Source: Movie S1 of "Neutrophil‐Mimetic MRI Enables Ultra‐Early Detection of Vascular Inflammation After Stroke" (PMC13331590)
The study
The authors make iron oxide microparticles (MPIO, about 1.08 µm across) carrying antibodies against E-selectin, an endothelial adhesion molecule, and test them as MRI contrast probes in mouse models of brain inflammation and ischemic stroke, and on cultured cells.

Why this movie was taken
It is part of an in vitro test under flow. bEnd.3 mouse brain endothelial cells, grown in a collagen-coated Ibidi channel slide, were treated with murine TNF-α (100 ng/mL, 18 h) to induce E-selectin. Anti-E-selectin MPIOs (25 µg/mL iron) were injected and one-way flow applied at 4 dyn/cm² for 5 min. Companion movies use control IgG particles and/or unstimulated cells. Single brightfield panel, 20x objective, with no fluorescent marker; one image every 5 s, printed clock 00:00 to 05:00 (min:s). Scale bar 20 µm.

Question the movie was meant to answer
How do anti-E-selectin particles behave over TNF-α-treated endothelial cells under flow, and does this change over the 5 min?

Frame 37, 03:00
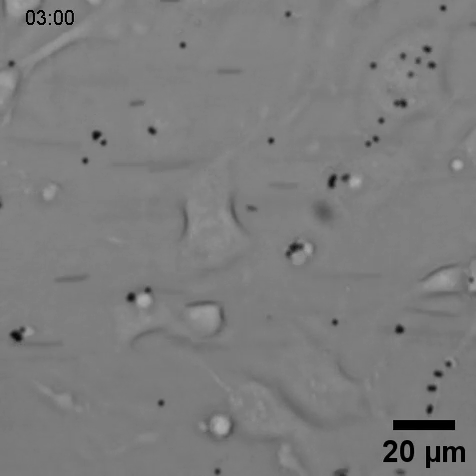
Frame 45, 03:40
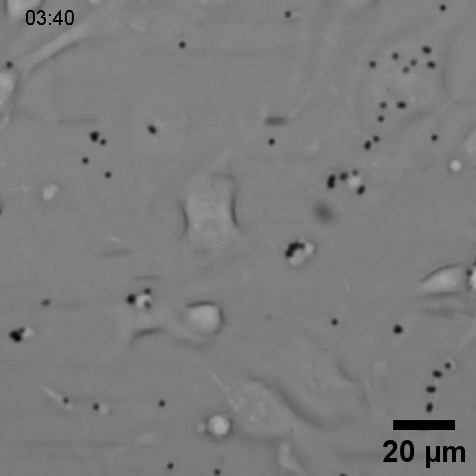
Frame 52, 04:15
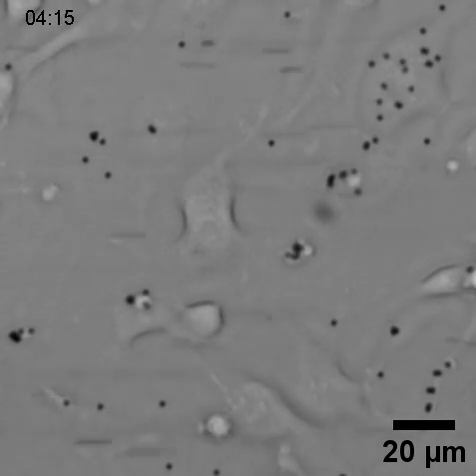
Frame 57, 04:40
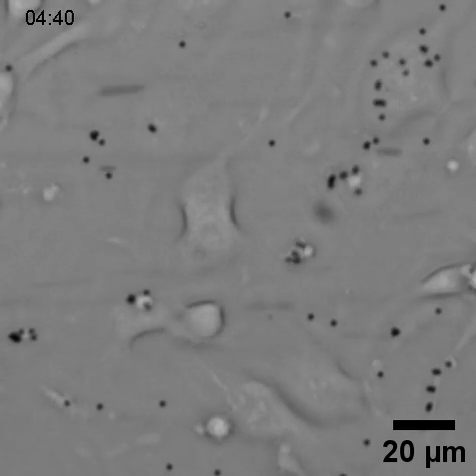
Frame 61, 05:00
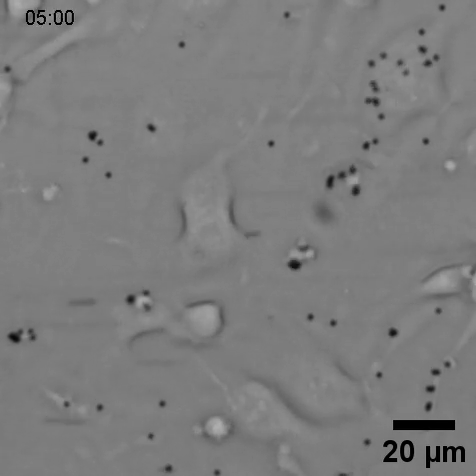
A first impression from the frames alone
Antibody-coated beads roll or slide several micrometres without letting go. Seen: the 04:15 arrival travels about 10 µm in 15 s, and the adjacent pair pauses and then advances about 4 µm. Neither leaves the cell, and close neighbours barely move. Antibody bonds are generally expected to give firm arrest, so selectin-like stop-and-go motion suggests few bonds at a time, bonds broken under load, or E-selectin dragged through the membrane. The mechanism is inference, and 5 s sampling cannot separate rolling from sliding.

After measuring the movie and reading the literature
Captured beads creep several micrometres across one cell
On one inflamed brain-vessel cell in one movie, six of seven tracked magnetic beads (or small clumps) carrying E-selectin antibody shifted 2-8 micrometres in the same direction over the nuclear area without leaving, whereas 47 of 51 elsewhere shifted less than 2 micrometres along that axis.

What is missing comes first. Flow direction could not be established from the streaks, cell height and E-selectin were not measured, and no second movie of stimulated cells with anti-E-selectin beads exists. Cause and mechanism are therefore untested.

What is seen is clear on one cell. The bead that appears at 04:15 is displaced leftward in successive frames, about 10 µm in 15 s, then merges with an earlier bead; a nearby clump pauses and then advances 4-5 µm. Seven beads or clumps over this nuclear area gave long tracks. Six moved more than 2 µm left, five more than 4 µm, none right. Elsewhere 4 of 51 moved more than 2 µm, also left, and none more than 4 µm. Kymographs show jumps, pauses and slow creep while cell markings and edge beads hold still, so stage drift and bulk cell movement do not explain it. Bead counts argue against one bead leaving as another lands, although 5 s gaps leave some doubt for the 04:15 bead.

The region was chosen after seeing the tracks. With a wider box the count falls to 6 of 12, and over the whole cell patch to 7 of 15, but the five largest movers stay on this cell whatever the box, and no other part of the field is comparable.

My preferred reading is that these beads are restrained but not locked: few or turning-over attachments slip under shear and settle again. Their mean speed is under 1% of what I estimate for a free bead at this shear. Dragging of E-selectin in the membrane remains open for the slow creep, though most apical selectin is reported immobile or confined (PMC7548125). Because flow direction is unproved, transport by the cell cannot be fully dismissed either. Speed hardly declined with time on the cell, which gives little support to progressive bond strengthening.

The companion movies do not replicate it. In unstimulated cells with anti-E-selectin beads, one of six arrested beads crept more than 2 µm left, away from any marked nucleus; the one bead on a nucleus barely moved. The IgG movies had no open-field arrested bead to follow. A general rule about nuclei is therefore not supported.

The paper uses these movies and Figure 3 to count bound particles; the passages, figures and supplement text I checked do not describe bead motion. The nearest paper opened reports firm adhesion of anti-E-selectin microbubbles under flow (PMC6816780). What remains new is a modest case: retained antibody beads shifting several micrometres in one direction, mainly on a single cell.

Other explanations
1. E-selectin or apical membrane dragged with the bead, bonds intact: about 18%. For: smooth creep between jumps. Against: jumps to 4.5 µm in 5 s; PMC7548125 reports about 80% of apical selectin immobile or confined. Not tested here.
2. Cell-driven transport or apical surface flow: about 8%. For: one direction, mainly on one cell, and flow direction is unproved, so this cannot be dismissed for the slow creep. Against: 0.67 µm/s is fast for cortical flow (established knowledge), and edge beads and cell marks hold still.
3. One bead leaving as another lands (false track): about 5% as the account of the whole pattern, somewhat higher for the single 04:15 arrival. For: 5-s gaps; new beads do land on this line (frames 49, 52). Against: ordered positions, conserved counts to frame 54, and continuous tracks of 13-34 frames in other beads.
4. Magnetic or bead-bead attraction: about 3%. For: some end touching. Against: motion starts far from partners and always goes left.
5. Stage drift or imaging artefact: about 1%; drift after frame 10 is shared and about 1 µm or less.

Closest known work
Nearest paper opened: PMC6816780 (in part). Anti-E-selectin microbubbles on TNF-treated HUVEC in the same Ibidi slide type at 2 dyn/cm2, reported as firm adhesion surviving a 20 dyn/cm2 pulse. Same: antibody particle, E-selectin, flow, live endothelium. Differs: about 3 µm bubbles, counts only, no creep in the passages read. Left as new: directional micrometre-scale displacement of retained 1-µm beads, mainly on one cell.
PMC7548125 (opened in part): spectrin/CD44 confine apical E-selectin and sustain PMN rolling. Same: receptor anchorage. Differs: neutrophils, natural ligands; no antibody beads under flow in the passages read.
PMC8918460 (opened in part): dual P-selectin/VCAM-1 MPIO; no flow-chamber motion in the passages read.
Not opened, abstract openings only: PMC11894259 (fibronectin microspheres on integrin, bond lifetimes), PMC13115945 (melanoma rolling and arrest on bEnd.3), PMC6560120 (selectin ligand probes over tissue), PMC5345883 (L-selectin-coated microspheres over tissue).
Lead from memory, untested: Chen, Alon and colleagues 1997, leukocytes rolling on antibodies (not retrieved). Eniola, Willcox and Hammer 2003 seen only as a reference.

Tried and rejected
Texture-based drift correction was confounded by labels and early image change; replaced by median bead step. Scale-bar false detections masked. Flow direction from streak tails: failed. Speed versus time since landing: weak. Bead darkness as a height proxy (51 versus 43): confounded by clumps and debris. Steps >1 µm elsewhere are 11 left, 11 right, so step direction outside the area gives no support. I first attributed the movers elsewhere mostly to debris; a brightness criterion marked only 4 tracks as near debris, and 11 of the 47 others moved >1 µm (5 right, by up to 1.9 µm; 6 left), so that claim is withdrawn, although the criterion missed visibly debris-borne beads.

